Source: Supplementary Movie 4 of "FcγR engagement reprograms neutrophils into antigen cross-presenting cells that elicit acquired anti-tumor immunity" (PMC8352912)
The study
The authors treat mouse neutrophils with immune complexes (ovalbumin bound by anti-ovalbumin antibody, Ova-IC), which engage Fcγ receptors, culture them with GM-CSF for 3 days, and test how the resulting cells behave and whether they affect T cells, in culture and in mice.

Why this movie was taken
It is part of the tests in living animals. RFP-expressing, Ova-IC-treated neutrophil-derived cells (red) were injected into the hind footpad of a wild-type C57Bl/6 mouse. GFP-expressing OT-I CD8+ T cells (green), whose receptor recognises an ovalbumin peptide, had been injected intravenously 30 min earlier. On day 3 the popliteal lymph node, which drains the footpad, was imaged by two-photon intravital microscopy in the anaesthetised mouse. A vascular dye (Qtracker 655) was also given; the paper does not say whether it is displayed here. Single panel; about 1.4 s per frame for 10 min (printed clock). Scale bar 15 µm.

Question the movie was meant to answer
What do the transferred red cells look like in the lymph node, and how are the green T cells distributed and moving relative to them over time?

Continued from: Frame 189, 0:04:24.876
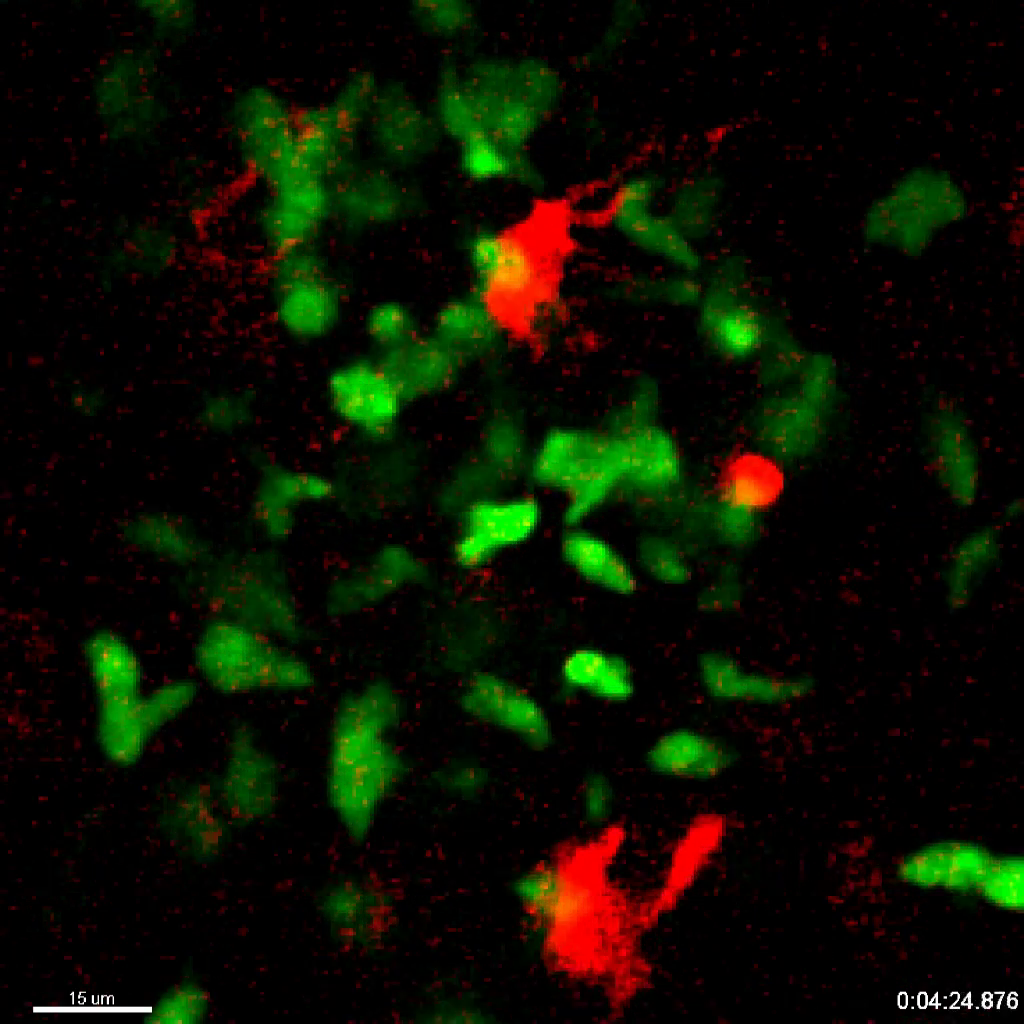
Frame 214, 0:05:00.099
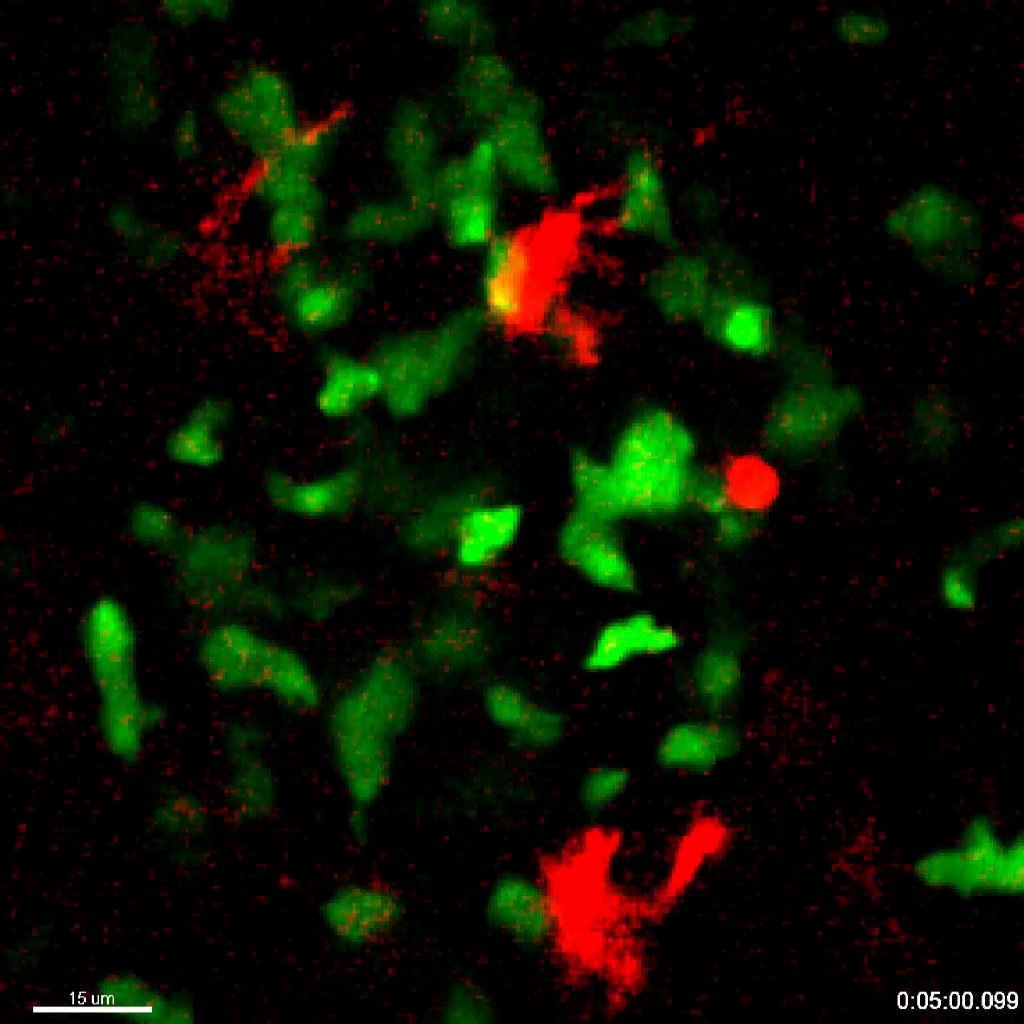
The branched RFP+ cell is rebuilding its contact surface while T cells stay against it. From its lower side a faint, looped RFP+ projection spreads, then condenses within about 25 seconds into a stubby arm, probably a membrane veil folding up as dendritic cells' veils do, although part of it may have entered the imaged depth. On the opposite flank, the rounded GFP+ body flattens into a narrow strip along the RFP+ surface, and a bright T cell from above moves down to the upper end of that flank. The T cell at the arm tips stays beside them, so that meeting has lasted about half a minute.

At the lower RFP+ cell, the returning flank signal resolves into a rounded T cell abutting the body. The round RFP+ body loses its overlap, though dim T-cell signal lingers alongside.

Away from RFP+ cells, one T cell extends several lobes, then settles on one axis and shifts about 6 µm (10 µm/min), probably repolarising. A Y-shaped T cell withdraws its side branch.

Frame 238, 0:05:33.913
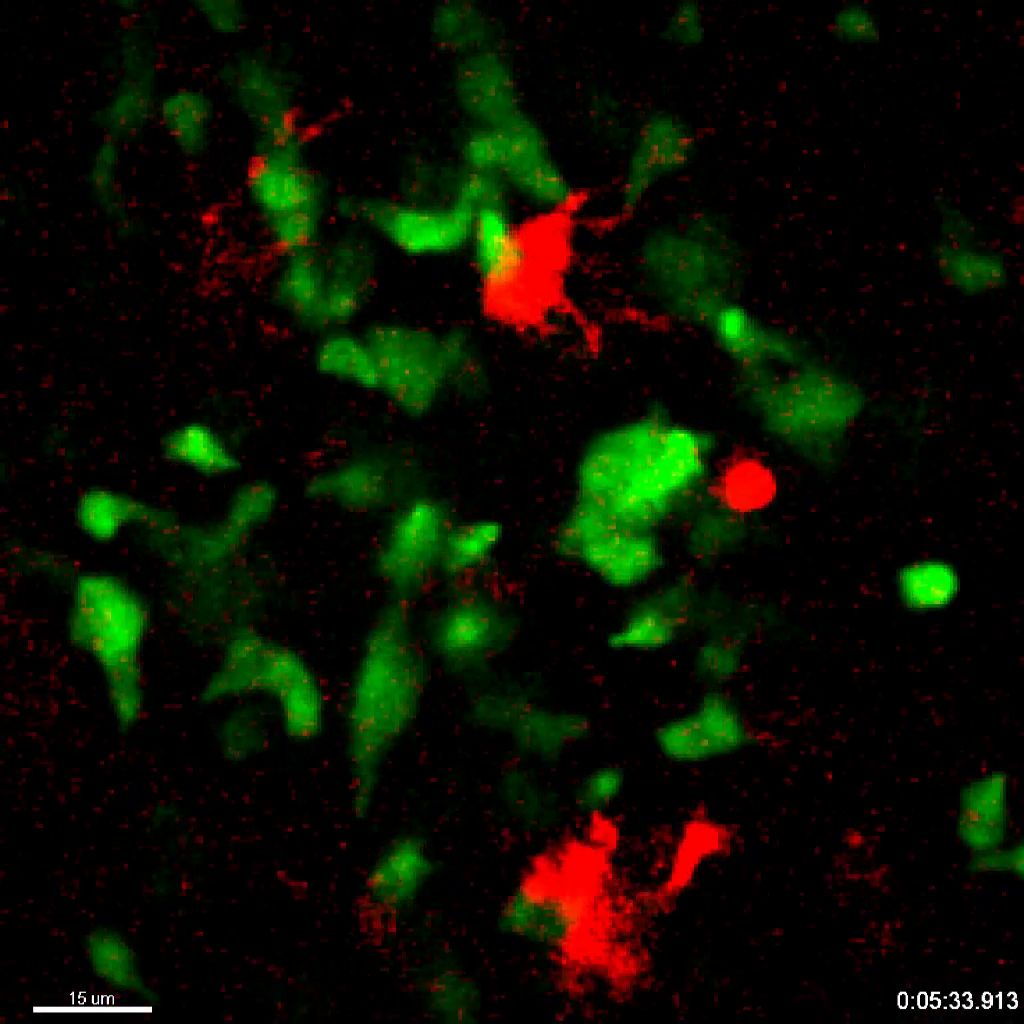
The branched RFP+ cell keeps its body in place while its arms and its T-cell contact zone change. Its stubby lower arm thins, and a second, finer arm reaches about 12 µm from the same side within roughly 20 seconds, stopping just short of the nearest T cells. The imaged depth wobbles over the last seconds of this change, so the fine arm may partly be coming into view rather than growing. The T cell at the upper arm tips draws away, leaving only a thin rear near them. On the opposite flank, GFP/RFP overlap shifts upward as a bright T-cell strip appears and the neighbouring T cell turns outward. One T cell may be sliding along the surface, or two may be exchanging places.

The lower RFP+ cell's body spreads partly over its flanking T cell, at least in projection. Elsewhere, a T cell moves about 7 µm (12 µm/min) off a faint RFP+ patch, another loses its long tail and rounds up, and the large central T-cell group compacts beside the round RFP+ body. That grouping could be mutual crowding, so it does not establish antigen-driven clustering.

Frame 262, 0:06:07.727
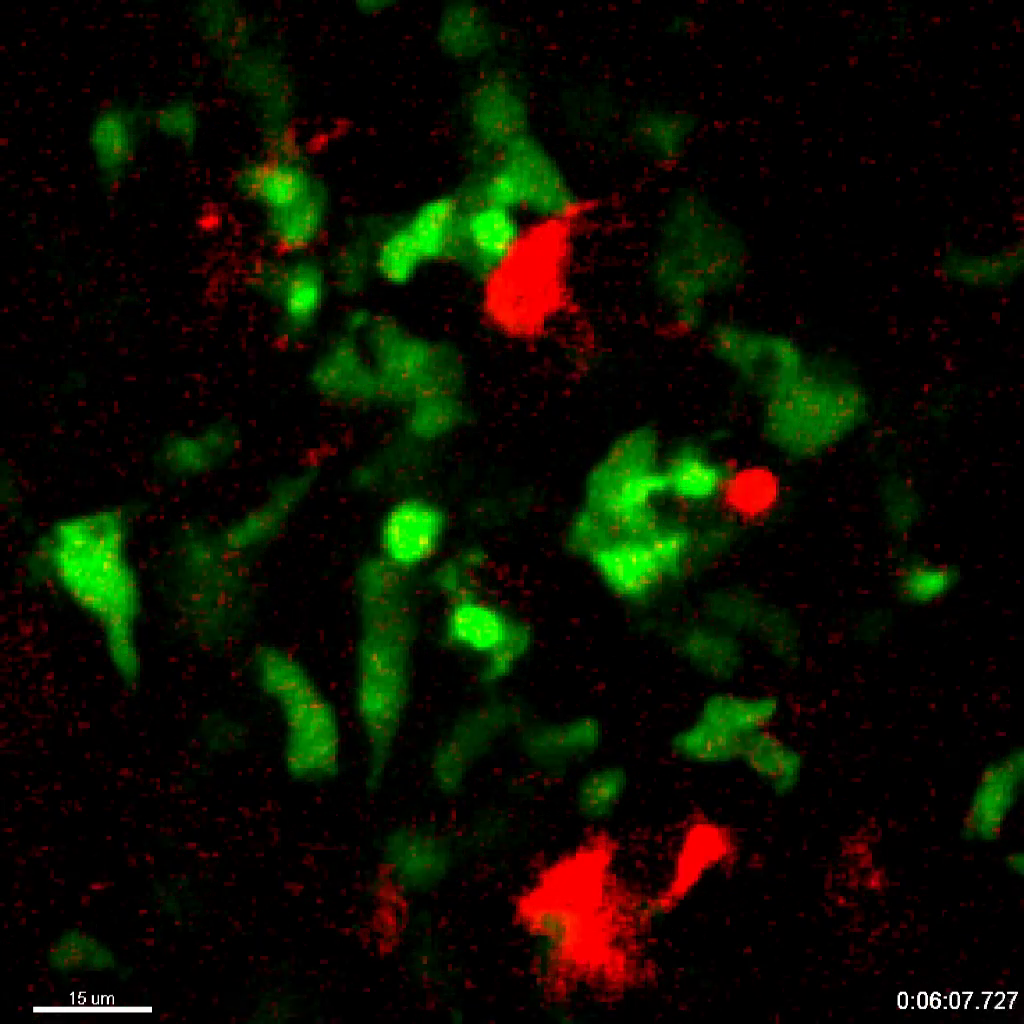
The branched RFP+ cell keeps its T-cell contact while its thin arms flicker in and out of the imaged depth. Early on, the upper and finer arms vanish together for a few seconds and return as the whole field shifts, so their fading cannot be read as retraction. The finer arm then reaches the edge of a neighbouring T cell, while the upper arm briefly shows a length of about 20 µm. The stubby lower arm opens into a thin loop and fades to faint wisps, which does suggest some folding away. On the opposite flank, the T-cell strip rounds up yet stays against the body as GFP/RFP overlap falls, so a changing contact shape does not mean detachment.

The compact central T-cell group opens into a C shape. From it, a bright T-cell lobe narrows behind a bulbous tip that reaches the round RFP+ body's edge. This weakens mutual crowding as the whole explanation, but the T cell could simply be exploring: the round body itself grows no arms.

At the lower RFP+ cell, flanking T-cell signal shrinks. Far from RFP+ cells, a tapered T cell advances 5-6 µm (about 10 µm/min), its tail trailing, and its front meets another T cell.

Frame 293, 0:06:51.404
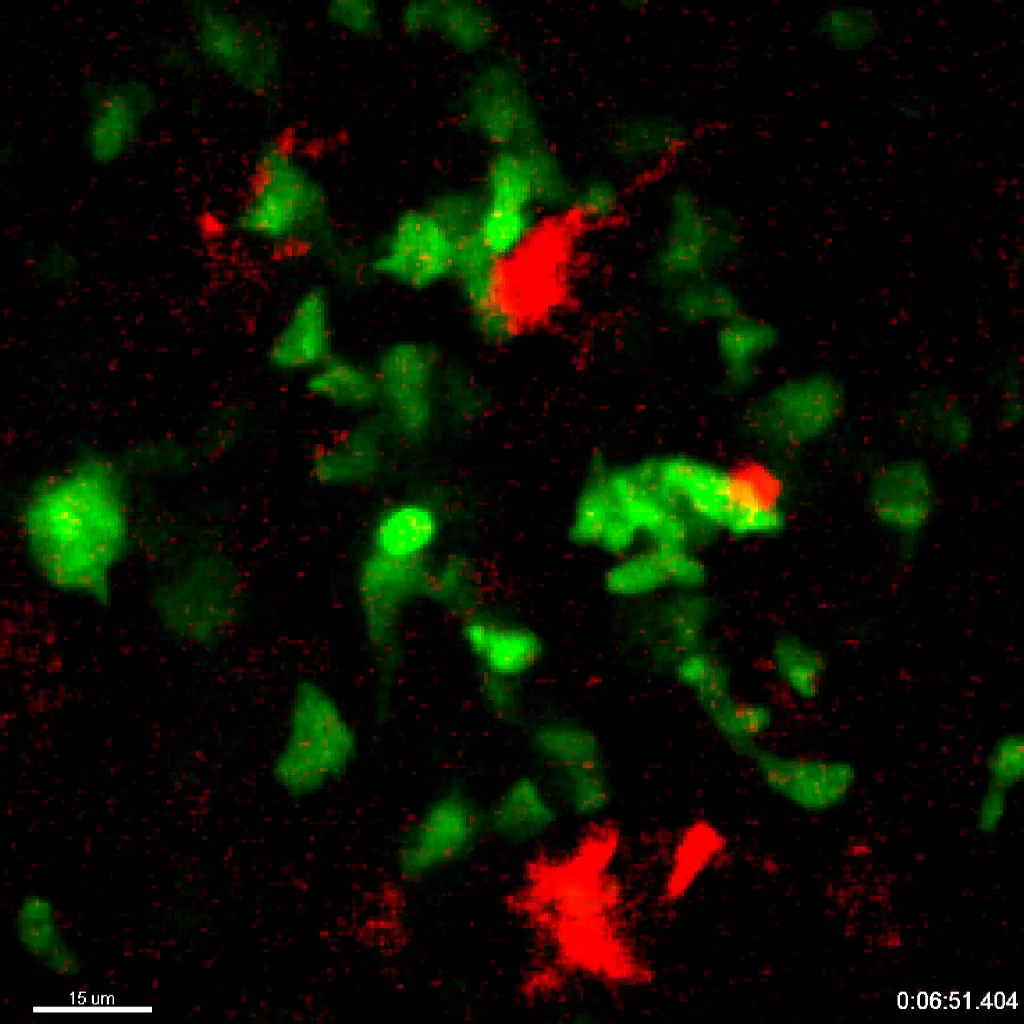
A T cell from the central group has turned its tentative touch on the round RFP+ body into broad contact. Its lobe widens and presses against the body within about 15 seconds, then advances over or beneath it, so that by the end GFP and RFP overlap and T-cell signal reaches past the lower edge. The front covers about 8 µm in 44 seconds (11 µm/min), a crawling speed. The T cell does this work while the body stays put and armless, so adhesion, scanning of a dying cell or simply crawling past all remain possible; overlap does not show engulfment. Behind it, the C-shaped group partly separates into distinct lobes.

The branched RFP+ cell's upper arm sharpens to about 20 µm within 15 seconds and persists. It was glimpsed at a similar length shortly before, so it is more likely back in the imaged depth than newly grown. T cells still line the opposite flank, again reaching its lower end.

Above the lower RFP+ cell's lobe, a forked T cell moves off, with thin signal trailing behind: a stretched uropod or a following cell. The tapered T cell, now merged in view with its neighbour, draws in its tail; together they look like one large round body.

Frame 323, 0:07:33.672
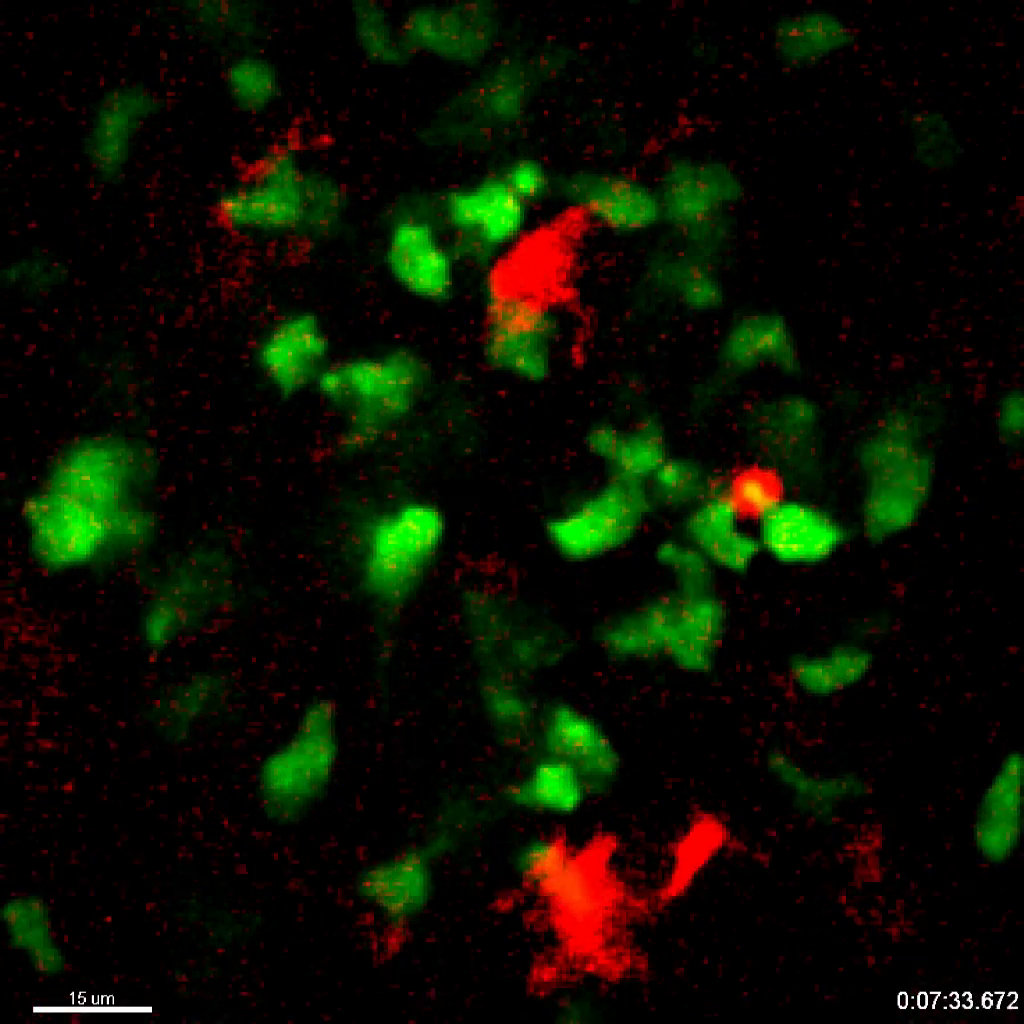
The T cell that pressed onto the round RFP+ body has crawled past it, favouring passage over capture or engulfment. Its front advances about 8 µm (11 µm/min) as its rear pulls free of the central group, and it rounds up just beyond the body. A second T cell is now against the body and a small GFP/RFP overlap remains, so contact passes between cells. The central group loosens into separate T cells, which argues against a stable cluster.

At the branched RFP+ cell, T cells on the upper flank compact and partly separate, while one spreads from the lower end, still overlapping it, and a thin arm descends beside it. Another T cell reaches the base of the long upper arm and comes to lie over it; a separate RFP+ fragment remains in line beyond, so the arm is probably hidden or out of depth there rather than fully retracted. At the distant RFP+ strands, one T cell stays between two of them and extends a narrow process along one.

The trailing signal behind the forked T cell separates and contracts into its own lobed body, favouring a following cell over a uropod. GFP overlap appears at the lower RFP+ cell's upper edge, suggesting a new T-cell approach there.

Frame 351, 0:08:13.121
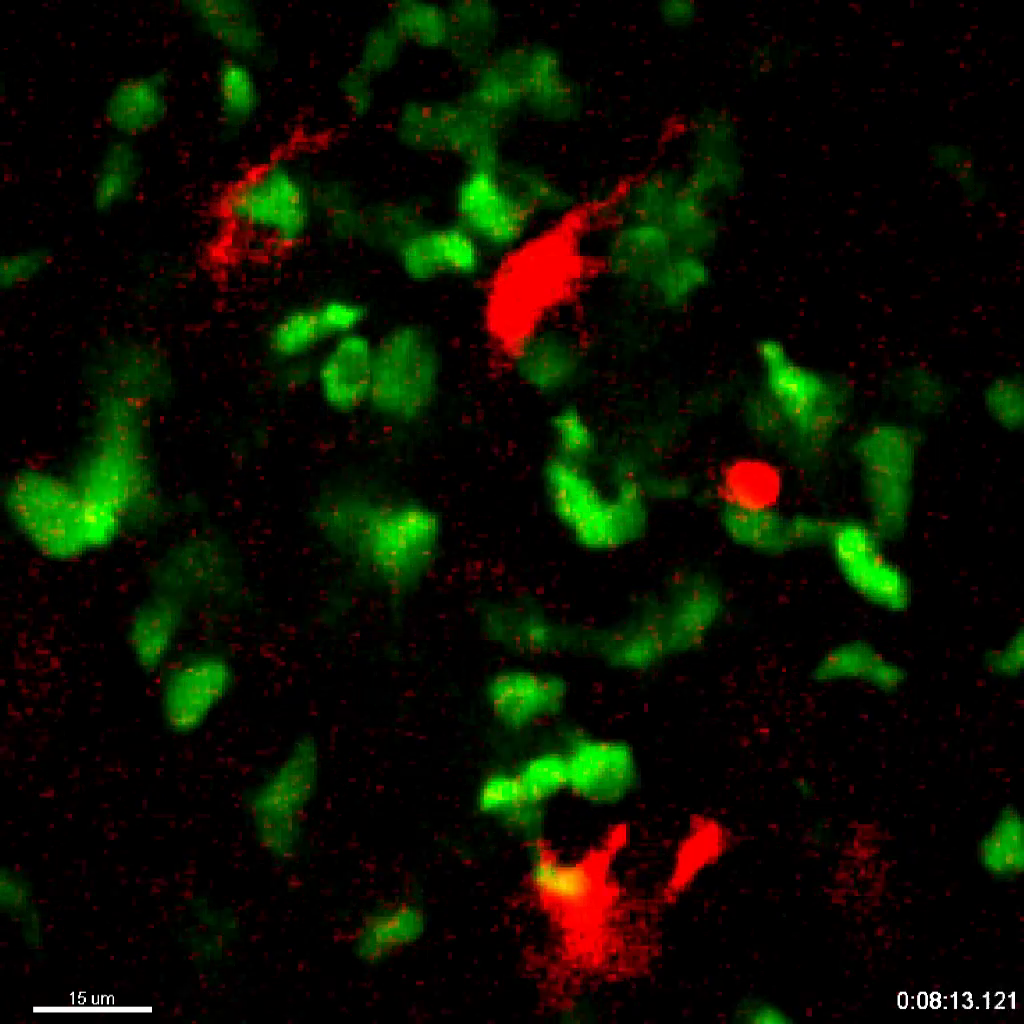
The T cell that crossed the round RFP+ body has fully cleared it, supporting a passing contact. It stretches flat beyond the body, then turns and shortens into a rod, its centre advancing roughly 9-10 µm (about 14 µm/min). A thin GFP+ strand lingers behind it, either its uropod or a process of the second T cell, which stays beneath the body. The GFP/RFP overlap fades while the body remains round and whole.

At the lower RFP+ cell, a T cell from the pair above sends a tapered process across the gap within about 10 seconds, and it meets the GFP already overlapping the upper edge. The overlap condenses into a bright patch, so T-cell signal has held this edge for most of a minute: a new contact, by arrival at the surface or by a cell already beneath it.

The T cell at the branched cell's lower end, cupped between the body and a thin arm, holds on for about half a minute, then appears dim and mostly clear of the surface. In that last step the long upper arm sharpens and a denser RFP+ body appears among the distant strands, so a depth shift explains much of this. The strands therefore belong to a third branched RFP+ cell, and the T cell between them is still there.

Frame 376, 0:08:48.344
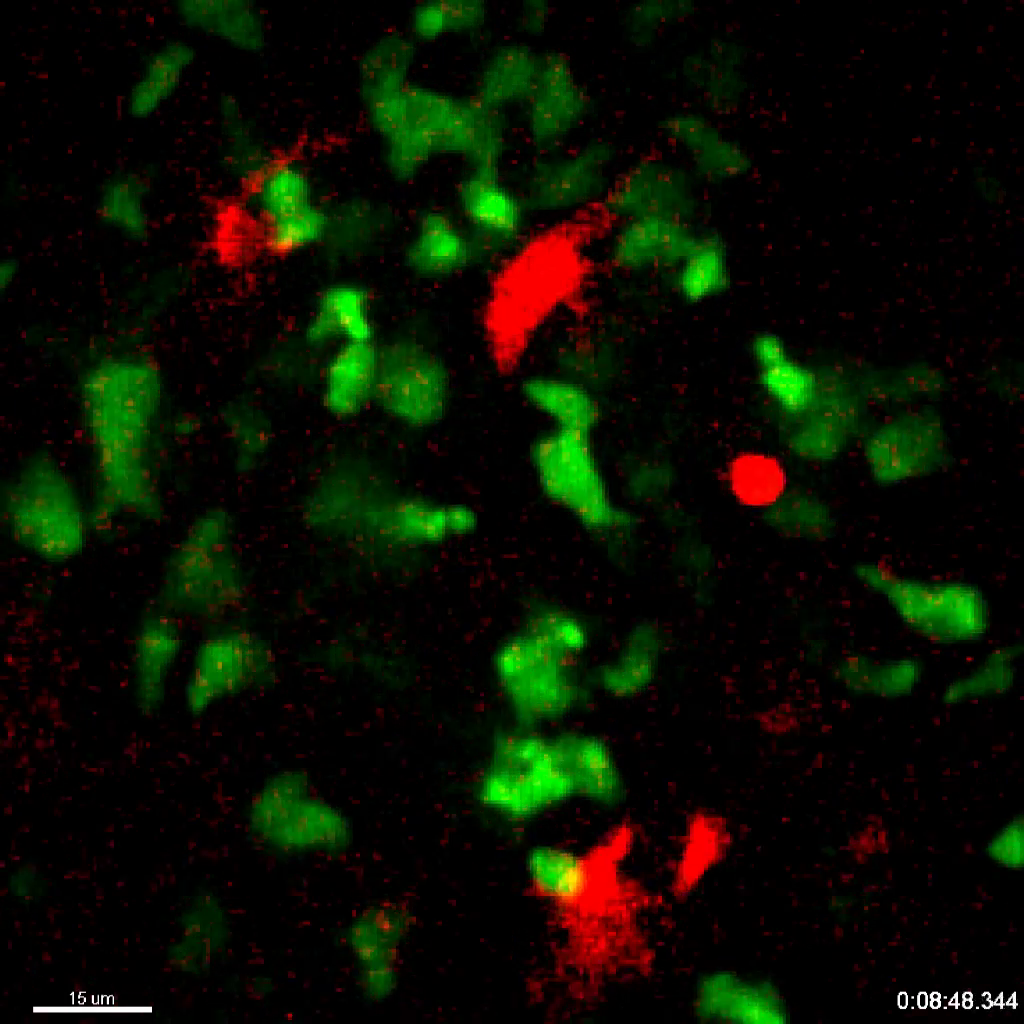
The T cell that crossed the round RFP+ body breaks its last link to that site as it crawls on. Its centre moves about 10 µm (roughly 17 µm/min), while the strand behind it stretches, thins and parts after about 25 seconds. A tapered tail stays with the moving cell, so much of the strand was probably its uropod, and the dim second T cell remains near the body.

At the lower RFP+ cell, the bright overlap resolves within seconds into a small rounded T-cell body, with overlap confined to the shared edge. T-cell signal has now stayed at this edge for over a minute, which supports real apposition. The process that joined it to the T cells above is no longer visible, and those cells compact together without reaching across again; the link either broke or left the imaged depth.

At the third RFP+ cell, the T cell between the arms brightens and overlaps them more strongly, tightening its contact or rising into the imaged depth; it has been there for more than two minutes. The branched cell's long arm fades again while its body stays put. Below it, the C-shaped T cell straightens and extends toward it without visibly touching.

